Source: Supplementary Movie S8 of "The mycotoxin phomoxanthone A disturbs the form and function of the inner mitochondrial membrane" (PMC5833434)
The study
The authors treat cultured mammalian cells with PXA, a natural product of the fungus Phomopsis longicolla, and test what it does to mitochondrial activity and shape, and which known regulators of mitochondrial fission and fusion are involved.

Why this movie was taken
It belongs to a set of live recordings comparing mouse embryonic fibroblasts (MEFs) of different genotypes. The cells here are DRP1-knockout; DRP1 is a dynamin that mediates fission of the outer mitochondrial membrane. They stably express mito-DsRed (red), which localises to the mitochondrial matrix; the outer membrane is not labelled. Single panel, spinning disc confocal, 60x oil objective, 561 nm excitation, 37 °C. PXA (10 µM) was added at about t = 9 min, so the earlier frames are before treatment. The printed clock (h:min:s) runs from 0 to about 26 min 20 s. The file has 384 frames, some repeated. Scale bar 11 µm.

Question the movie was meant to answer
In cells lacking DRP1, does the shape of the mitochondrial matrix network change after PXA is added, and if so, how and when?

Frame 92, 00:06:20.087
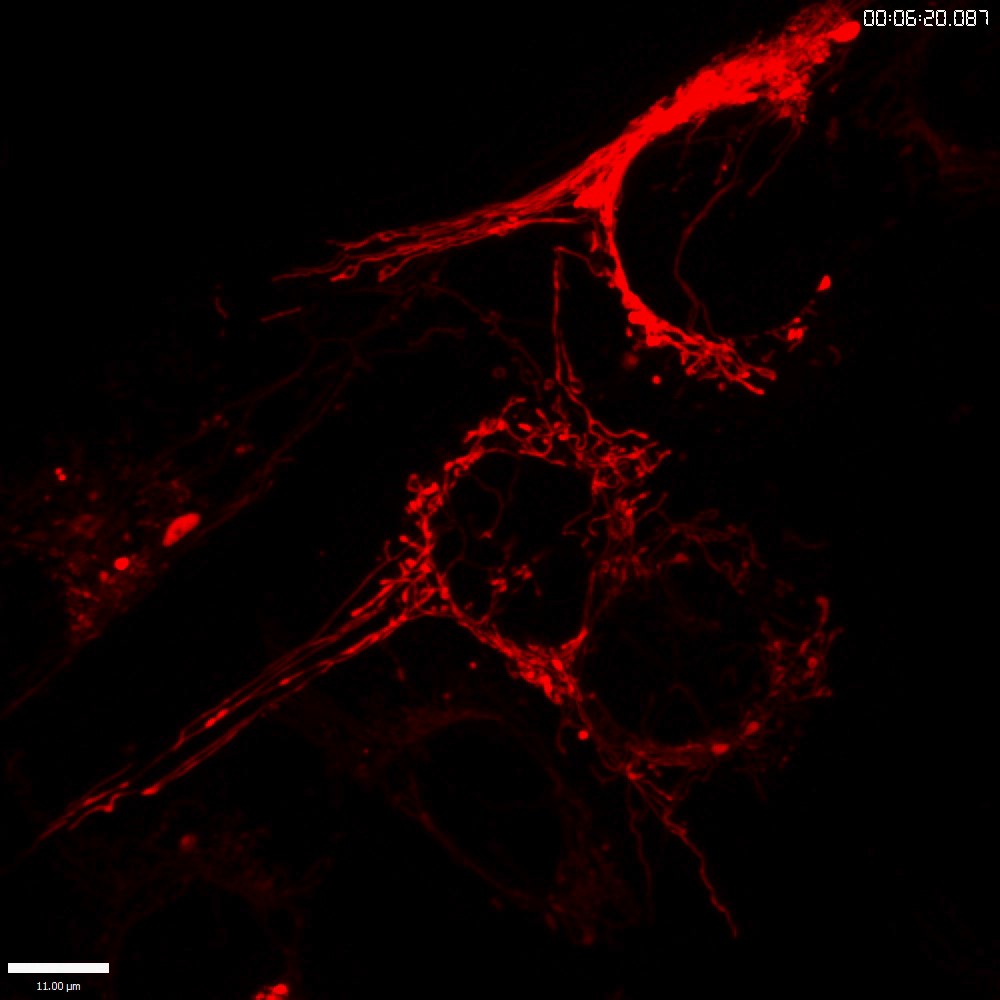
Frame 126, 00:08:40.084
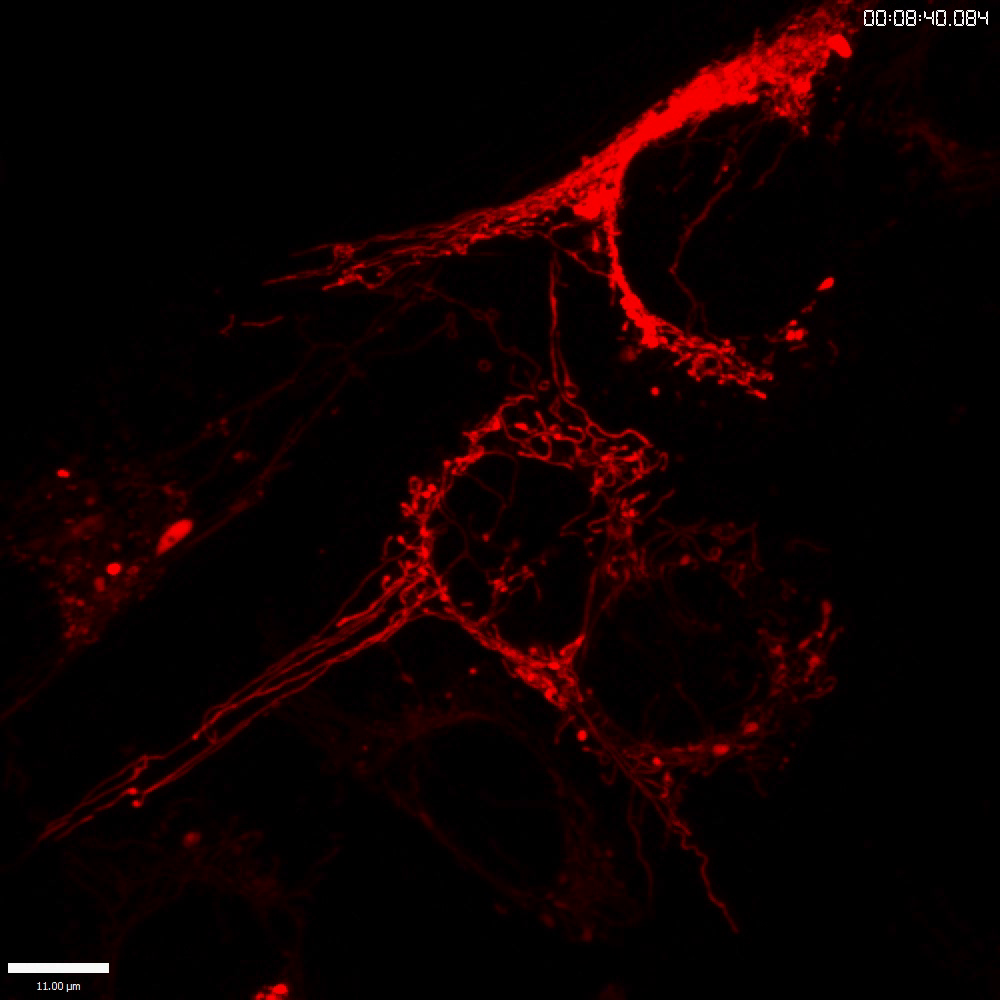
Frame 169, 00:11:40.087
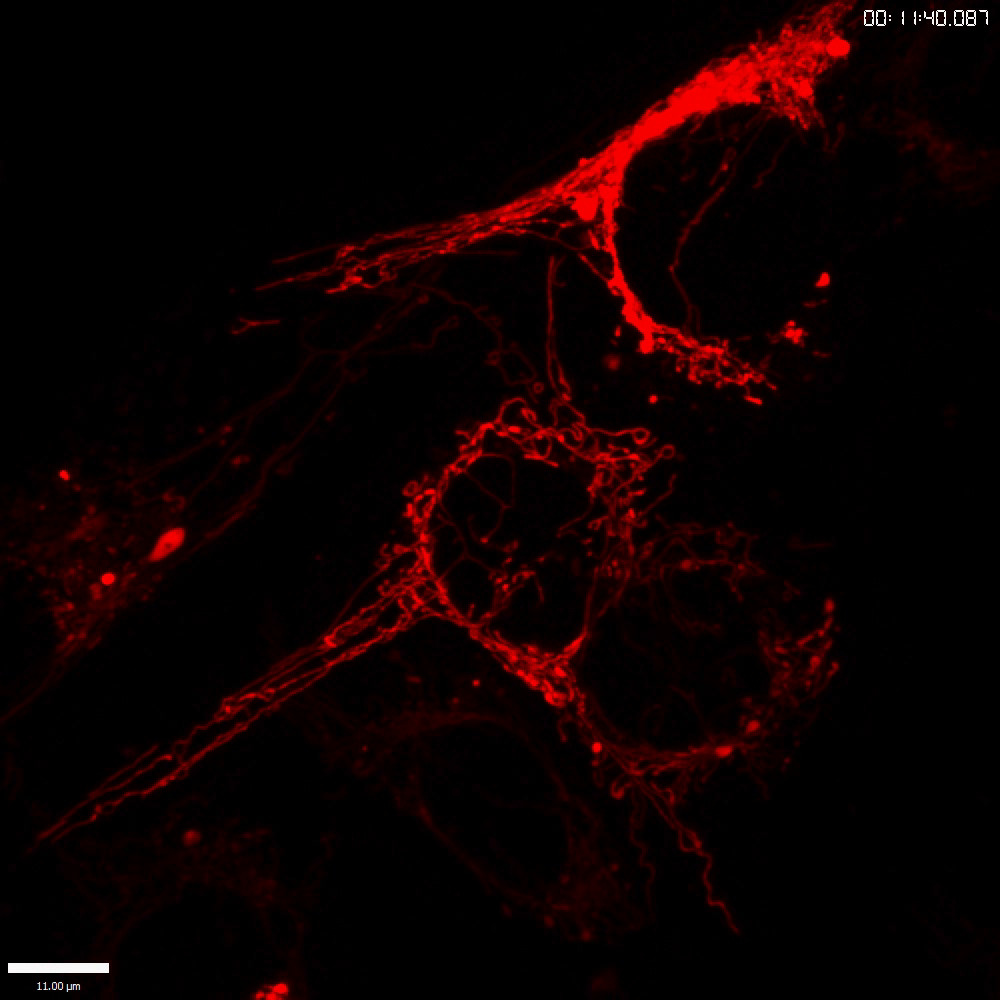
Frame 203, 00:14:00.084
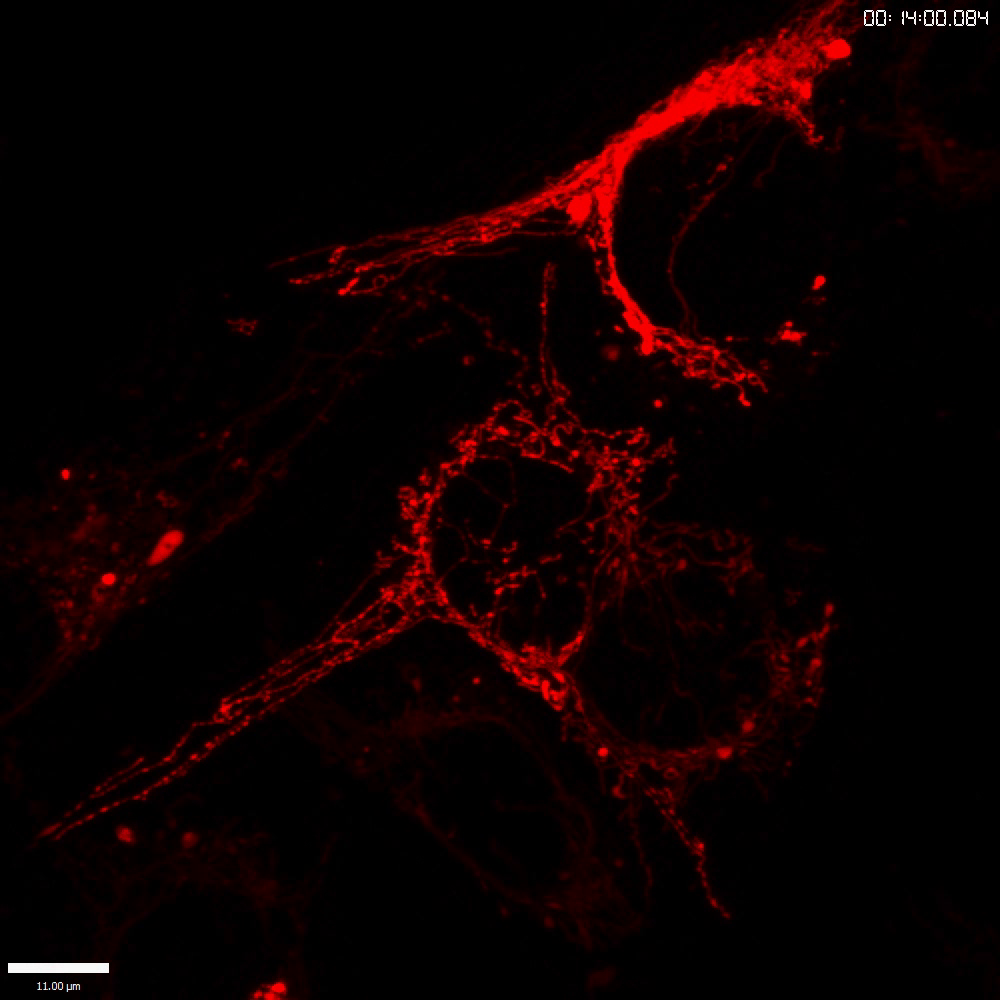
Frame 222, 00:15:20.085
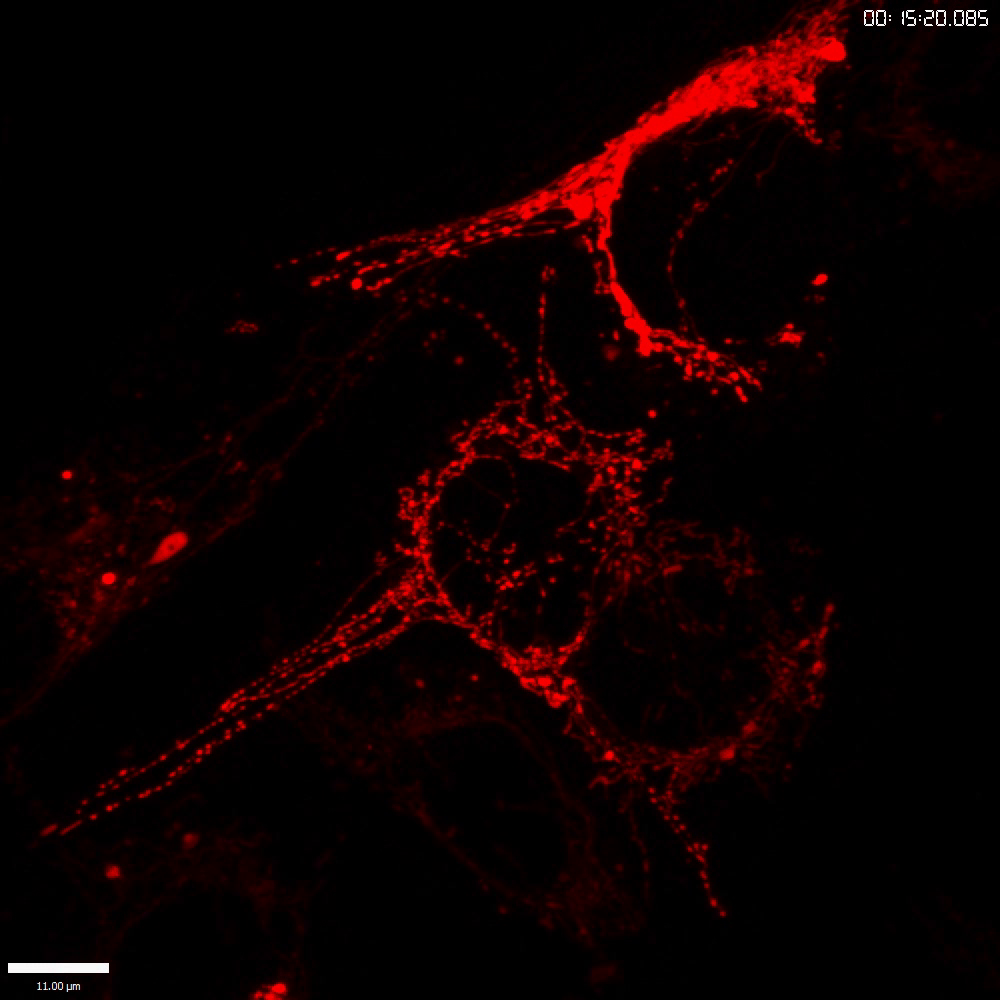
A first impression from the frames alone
Each transient beading is followed by an unusually smooth, continuous tubule state, then fine unevenness before the next episode. The brightest cell's process is finely beaded from 0:00 to 5:00, beads strongly at about 5:20, and is smoother at 6:00-6:20 than at the start, with straighter tubule ends by the nucleus. It beads again at 6:40-7:00, is mostly continuous at 7:20 and finely granular again by 8:40. A brief event near 12:20 is followed by long smooth tubules at 12:40-14:00, then abrupt conversion at 15:00. This resembles a relaxation cycle: constrict, reset to smooth, slowly roughen, constrict again. A post-event reset of matrix volume, ion content or membrane tension is a guess; there are only about four cycles in one cell.

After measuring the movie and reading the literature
Mitochondria bead briefly and recover; no cycle shown
In one recording of DRP1-lacking cells, mitochondria in three cells suddenly beaded, reversing within about 40 seconds in five of six episodes; the idea that each episode leaves them smoother than before held after only one of the six.

The claim that every beading episode is followed by an unusually smooth state fails its direct test. Comparing the images before each event with those 40-60 s after it, against event-free windows of the same region, fine contrast fell beyond the null after 1 of 6 events (5:20). After 7:00, 12:20 and 15:00 it was higher than before; after 10:00 the fall lay within the null; after 11:00 there was no change.

The beading itself is real. In the upper DRP1-knockout cell, process tubules turn into strings of elongated beads at 5:20 and at 7:00, both before drug, and are continuous again one or two images later. Contrast reaches 7.4 and 7.6 baseline SDs. The centre cell beads for one image at 10:00 and the faint left cell at 11:00, after drug. So three cells show it, each at its own time, which excludes a stage, focus or encoding fault.

After 5:20 the process tubules and the lower perinuclear tubules both look thicker and smoother, and both fall beyond their own null. But the spatial bootstrap includes zero, two regions without an event fell by 0.017-0.019 in the same window, and blurring the earlier images to the later width removes more contrast than was lost. Real swelling and a small change in height cannot be told apart; the return of contrast at 6:40 with width still high is the one point against pure defocus.

Slow roughening is not seen. Contrast is flat before 5:20 and declines over 7:20-12:00, so it is at its lowest just before the 12:20 event. The interval described as long smooth tubules is by 13:40-14:40 mostly above baseline, as beading spreads through the field in drug.

The likely explanation is known: spontaneous constriction of the inner compartment, reported with a DsRed matrix label and enhanced by dominant-negative Drp1. Connected networks in DRP1-K38A cells also let pH flashes spread, a plausible but untested reason for the synchrony within a process. Calcium, potential and outer membrane were not imaged. The wild-type vehicle movie shows no such event by eye or by the same spike test, but covers five minutes and mainly one cell, so dependence on DRP1 loss is not established.

The source paper's text passages, Figs 7 and 8 and all supplementary figures report drug-induced fragmentation and not these events. A decisive test is fast z-stacks of untreated DRP1-null and wild-type cells with matrix, outer-membrane and calcium or potential labels.

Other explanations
1) Height/focus change after the process moved. FOR: width proxy steps up at 5:20; blur matching over-explains the dip (0.099 expected, 0.131 seen). AGAINST: contrast is back at 0.175 at 6:40 while width is highest, 0.836. About 40% for the smoothing, near 0 for the beading.
2) Relaxation cycle (reset, slow roughening, threshold). FOR: the 5:20 dip; texture returns just before 7:00. AGAINST: overshoot in 1 of 6 events; no rise before 5:20; fall before 12:20; return at 6:40 in one step. About 3%.
3) Imaging light as trigger. FOR: repeated 561 nm exposure. AGAINST: none seen in WT S5, but 5 min only. No light-dose test possible. About 30% as contributor.
4) Drug. AGAINST for 5:20 and 7:00, which precede it. Cannot be excluded for 10:00, 11:00, 12:20, 15:00: PXA depolarises rapidly in Ramos cells.
5) Encoding or splice artefact. AGAINST: confined to one cell per event, and repeats within a time point nearly identical. Under 3%.

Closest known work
Nearest: PMC5472732 (Cho et al. 2017; opened in passages). Same: spontaneous, repetitive, reversible beads-on-a-string of DsRed-labelled matrix in neurons, 293T, HeLa, HepG2; potentiated by dominant-negative Drp1; bulging. Differs: individual mitochondria were unsynchronised; here most process tubules of a cell bead in the same image. Return is described to off-phase; no smoother-than-before state in the passages read.
PMC3981180 (opened in passages): pH flashes cover much larger areas, sometimes global, under DRP1-K38A. Same spread logic, but pH rather than shape.
PMC13627768 (opened in passages): review of pearling and un-pearling; search for 'overshoot' gave no hit.
PMC4802380 (abstract only): redox transients with shortening and re-elongation.
Lee and Yoon 2014 (transient contraction, OPA1) is recalled, searched for, not found, and not used.
Left as new: only same-image beading across a DRP1-KO MEF's process, a new setting; the overshoot rests on one event.

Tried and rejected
First took the centre cell as the brightest and saw no 5:20 event; corrected. Tile-wise spike detection: flags tiles at 5:20, 7:00, 10:00 and 11:00 but its top hits are static spots and moving ends, so not a count. Single-segment traces A and B suggested a deep dip after 5:20 (0.304 to 0.130; 0.420 to 0.157), but the path can switch tubules. The same trace on the centre vertical tubule suggested an overshoot after 10:00 (0.241 baseline, 0.588, then 0.155-0.164); the event-locked ROI test gives +0.005, so it is dropped. Process-tip position was unstable. The earlier statement that the cell-wide network beads is narrowed to the process tubules, since the perinuclear mass is too dense and bright to resolve.

